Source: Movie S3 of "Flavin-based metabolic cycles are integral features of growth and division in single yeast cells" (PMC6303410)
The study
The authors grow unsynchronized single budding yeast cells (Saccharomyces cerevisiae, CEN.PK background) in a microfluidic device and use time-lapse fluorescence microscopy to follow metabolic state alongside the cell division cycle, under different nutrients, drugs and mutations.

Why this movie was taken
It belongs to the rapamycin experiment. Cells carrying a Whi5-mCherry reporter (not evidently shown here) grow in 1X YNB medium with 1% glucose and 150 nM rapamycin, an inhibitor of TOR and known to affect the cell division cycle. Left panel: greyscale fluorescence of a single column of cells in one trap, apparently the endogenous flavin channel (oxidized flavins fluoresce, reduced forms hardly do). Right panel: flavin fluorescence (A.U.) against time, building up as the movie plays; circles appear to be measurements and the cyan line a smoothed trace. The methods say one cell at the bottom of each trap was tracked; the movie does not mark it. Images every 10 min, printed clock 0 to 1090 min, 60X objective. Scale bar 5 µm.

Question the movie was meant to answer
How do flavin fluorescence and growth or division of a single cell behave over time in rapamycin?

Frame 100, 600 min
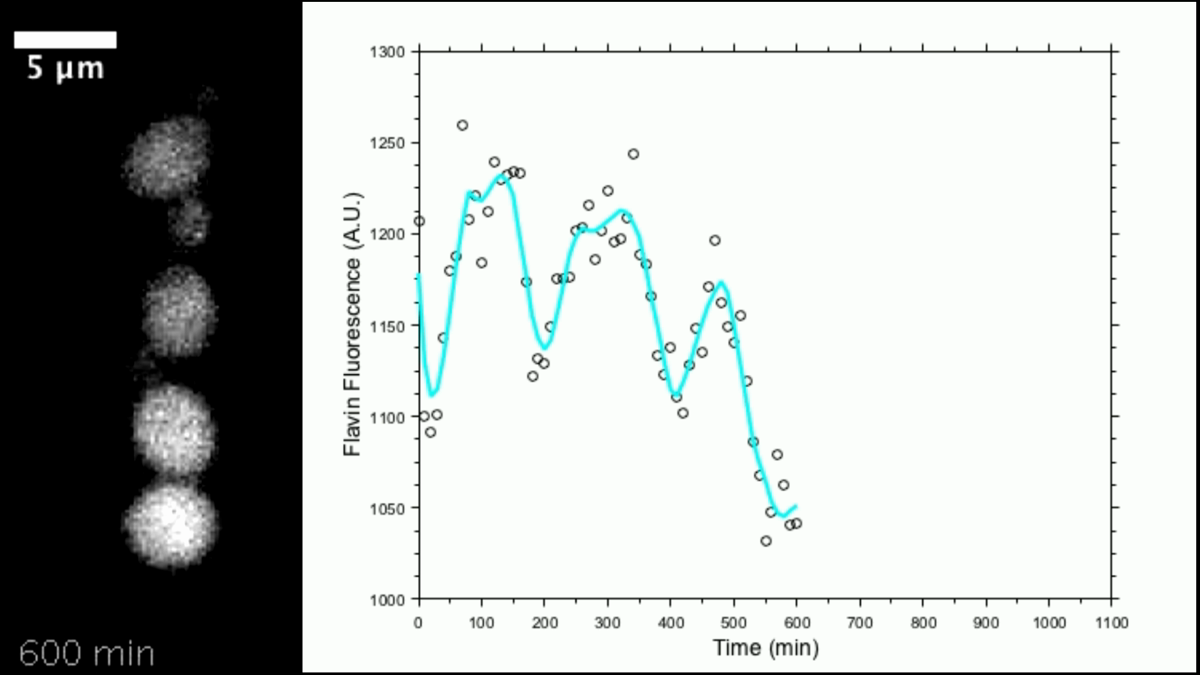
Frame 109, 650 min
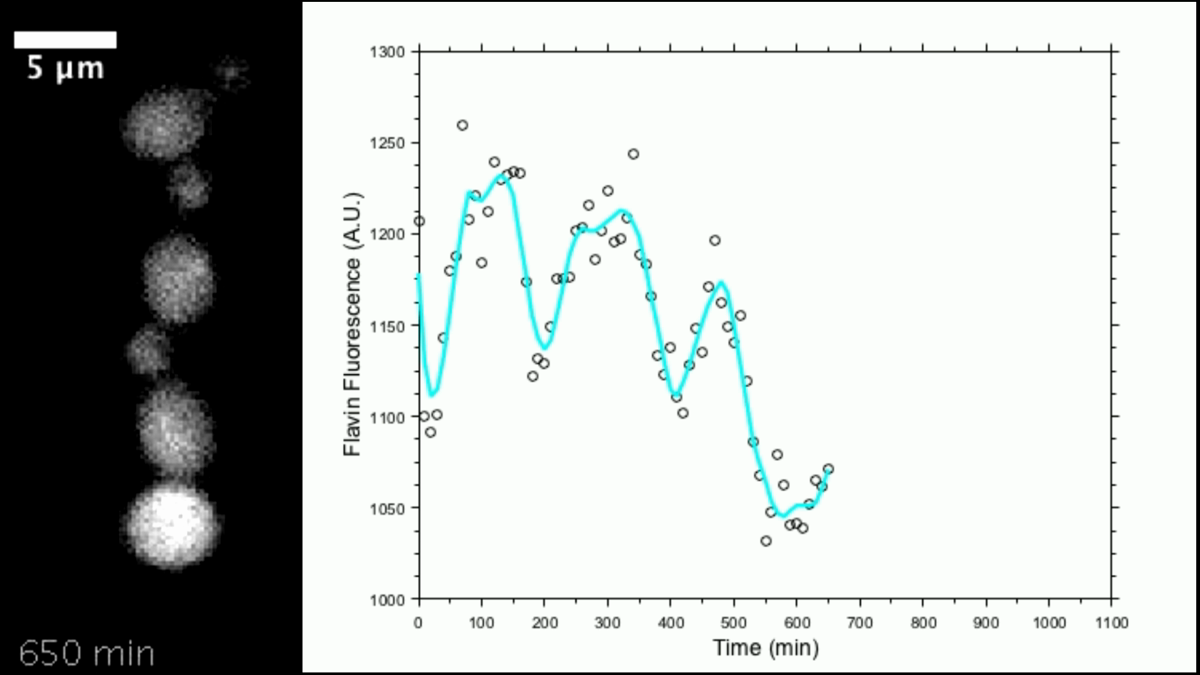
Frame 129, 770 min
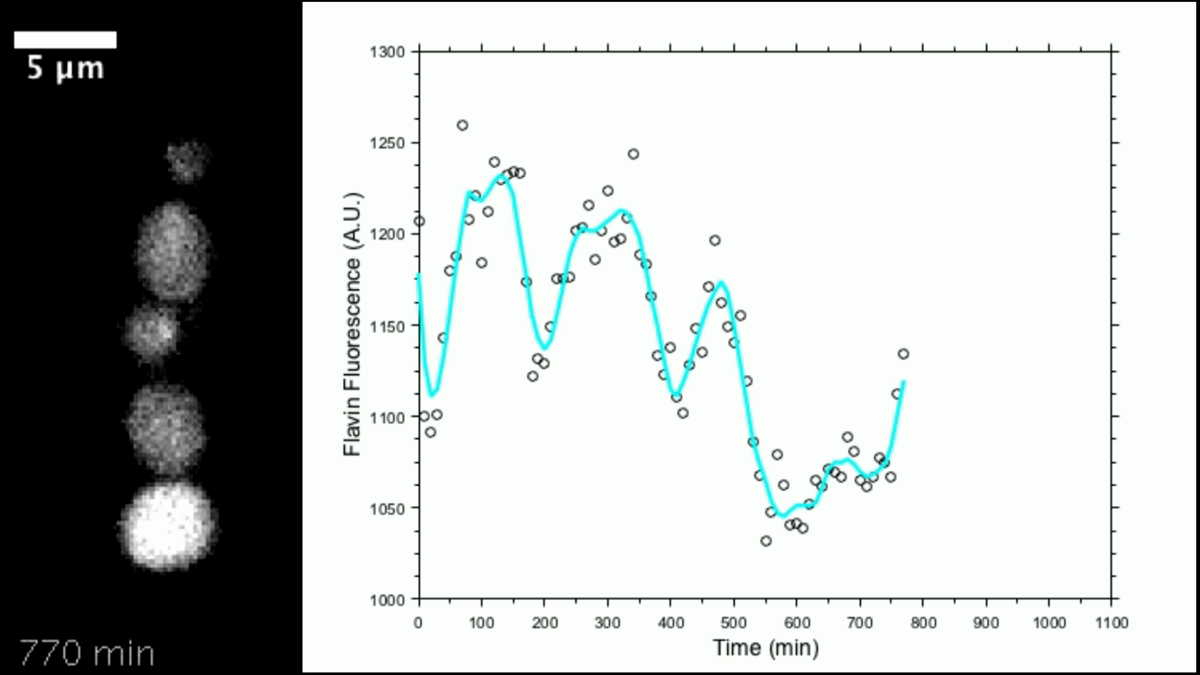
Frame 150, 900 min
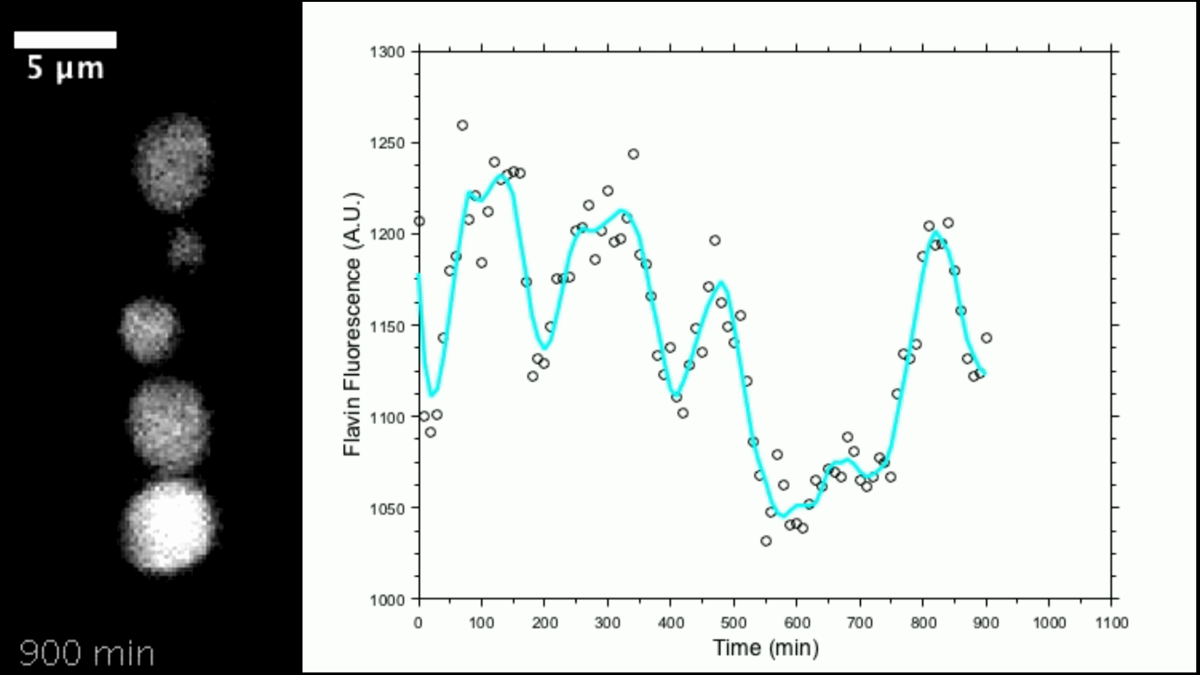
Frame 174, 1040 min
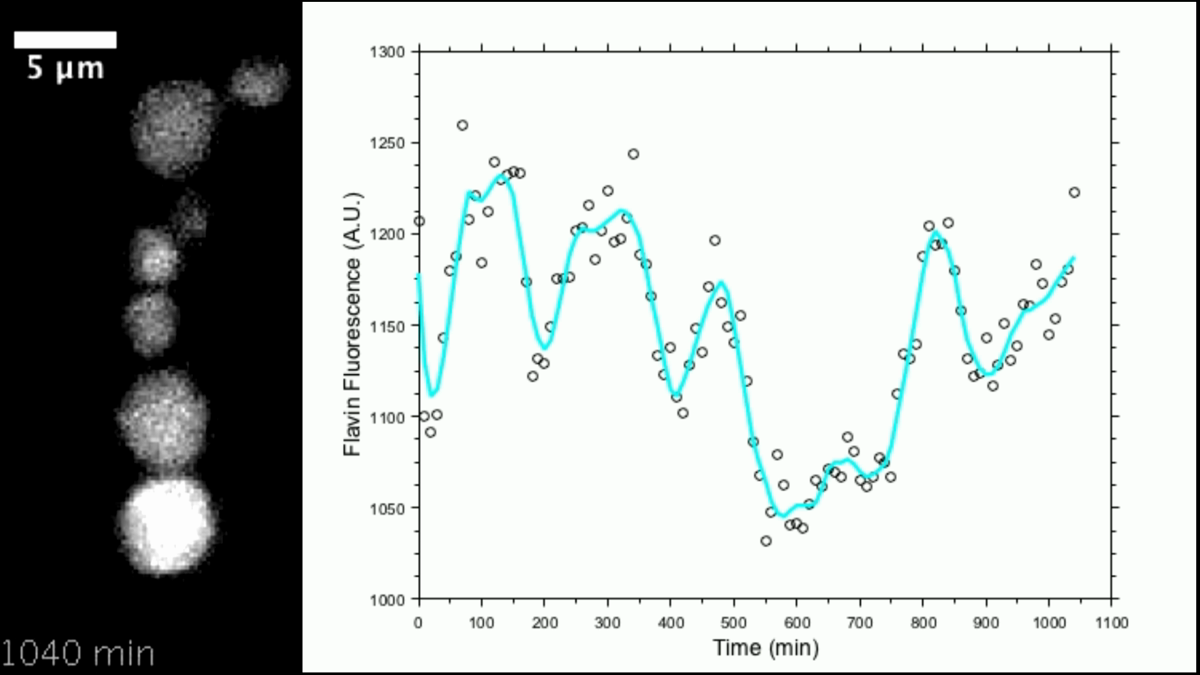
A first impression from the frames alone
Very small daughters may themselves be budding in rapamycin while the much larger bottom cell never does. Seen: new small bodies appear in this group near 600, 790 and 1020 min. From 800 to 880 min the second sits against the first daughter, with a gap to the large cell. The third stays against the second small body and ends away from the large cell. Another faint body appears beside the first daughter from about 1070 min. The supposed small parents are only about 2.5-3 µm across, whereas the unbudded bottom cell reaches about 4.8 µm. Established: yeast daughters normally grow to a critical size before Start, and TOR inhibition delays Start. Inference: if the small cells are the mothers, a chain of tiny first-time mothers passes Start within about 180-230 min of their own emergence, so size and budding are inverted within one trap. This goes beyond the notes, which leave parentage open. The second body's later movement with the large cell is evidence against it.

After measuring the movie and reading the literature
Do tiny yeast daughters bud? Probably not
In one trap of rapamycin-treated yeast, the clearest of three small bodies said to come from tiny mothers moves as if tied to a large cell instead, while the mother of the last body cannot be decided from this movie.

The test that would settle this, a bud-neck marker or brightfield, is not in the movie, so the mother of every small body is inferred. With what can be measured, a chain of tiny mothers is not supported: of the three bodies the reader gives to small mothers, one points clearly to a large cell, one moderately so, and one is undecided.

Four small bodies appear between the second cell and the larger third cell (C): A by about 610 min, B faintly at 770-790, T at 1000-1010, F at 1070-1080. At 820-880 min B touches A and a dark gap of about 1 um separates it from C. In that interval B-A distance is also steadier than B-C and only B-A shows a bright bridge. These measurements favour the reader.

Later motion does not. From 880 to 930 min C moves 3.3 um up the trap and B 2.9 um, while A stays. From 850 to 1020 min B remains 85-92 px from C while swinging about 34 degrees around it, as a tethered bud would. Co-movement alone can mislead: in Movie S2 a divided bud later moved with the neighbour it touched. B and C do not touch, so contact is a poor explanation here.

The dark gap does not exclude a neck. In the one control event, in Movie S2, the bud at the tip of the pear-shaped bottom cell touches its neighbour and lies 0.8-1.4 um from that cell, with the link often below display, before the authors' division mark at 780 min.

T appears beside B under C while B still keeps its distance to C, but lies nearer to B, and its later motion does not discriminate. F is seen in two or three frames; A's flavin fell before it appeared, which leaves A as a possible mother. Flavin falls also accompany A in the second cell and B in C, but a fall without visible bud makes this a weak hint.

Size is overstated as small: dim pixels are clipped to zero, and A measures 3.2-3.6 um when B is present. The bottom cell does stay unbudded and grows to 5.5 um, but it is the paper's own example without a division mark (Fig 4A right, Fig S7C), and the text already reports dividing and non-dividing cells in rapamycin.

All of this is one trap and one control event. No effect of rapamycin on size at budding was tested, and none is claimed.

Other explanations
1. A is the mother of B. For: contact, steady distance and brightness bridge at 820-880 min. Against: B then keeps fixed distance to C, not A, while swinging about C; A's flavin rises while B grows and C's falls by 31%. About 10%; needs B to leave A near 880 min and then stick to C.
2. B is the mother of T. For: T nearer to B than to C. Against: T appears under C while B still keeps its distance to C; B's fitted brightness shows no clear fall (142-168). About 22%.
3. A is the mother of F. For: F beside A at 1090 min; A's flavin fell 91 -> 71 at 920-1010 min. Against: specks at the top edge of 2 at 1070 min; A-2 shortens from 96-100 to 89 px as F appears. 2 or 3 frames only; about 45%, cannot tell. A would then be a 3.2-3.6 um daughter first budding some 270 min after C moved off, not a remarkable event.
4. Drifting cells or focus/display artefact. Against: each body grows from faint specks over independent images. Below 5% for A, B and T; for F, seen in 2 or 3 frames, about 5%.

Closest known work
Nearest: PMC6303410 (opened), same movie: dividing and non-dividing cells in rapamycin already reported. Left as new: nothing shown; only the unreported parentage of small bodies in one trap.
PMC3658268 (opened at passages): in low zinc, mothers continue dividing and daughters arrest; rapamycin only as a later challenge. Similar only if C and 2 are the mothers; different stress.
PMC3582507 (opened at passages): haploid yeast place the new bud next to the old division site; no rapamycin. Compatible with B then T under C, not tested here.
PMC10468069 (opened at passages): rapamycin promotes G1 arrest; TORC1 and cell separation in cdc15 and related strains.
PMC2756959, PMC2770260 (abstracts only): small daughters have longer G1; cells in poor nutrients have smaller critical size. No paper on chains of tiny first-time mothers in rapamycin was found in seven searches, which is a limited search.

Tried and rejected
Automatic seeds merged B and T from 1040 min (T-B = 0 in a check is an error) and a gradient watershed was unstable; a two-disc fit replaced both, with its 1010 min T fit discarded. Neck brightness was rejected as decisive because of clipping and the S2 control, though it favoured B-A over B-C. Flavin falls were first used as support; a base-rate check found a fall in A without a visible bud, so they are now a weak hint. Dropped from the first version: that C leaving A marks C's separation from its own bud (A may come from 2), and the claim that F is probably from 2. First script failed on import.

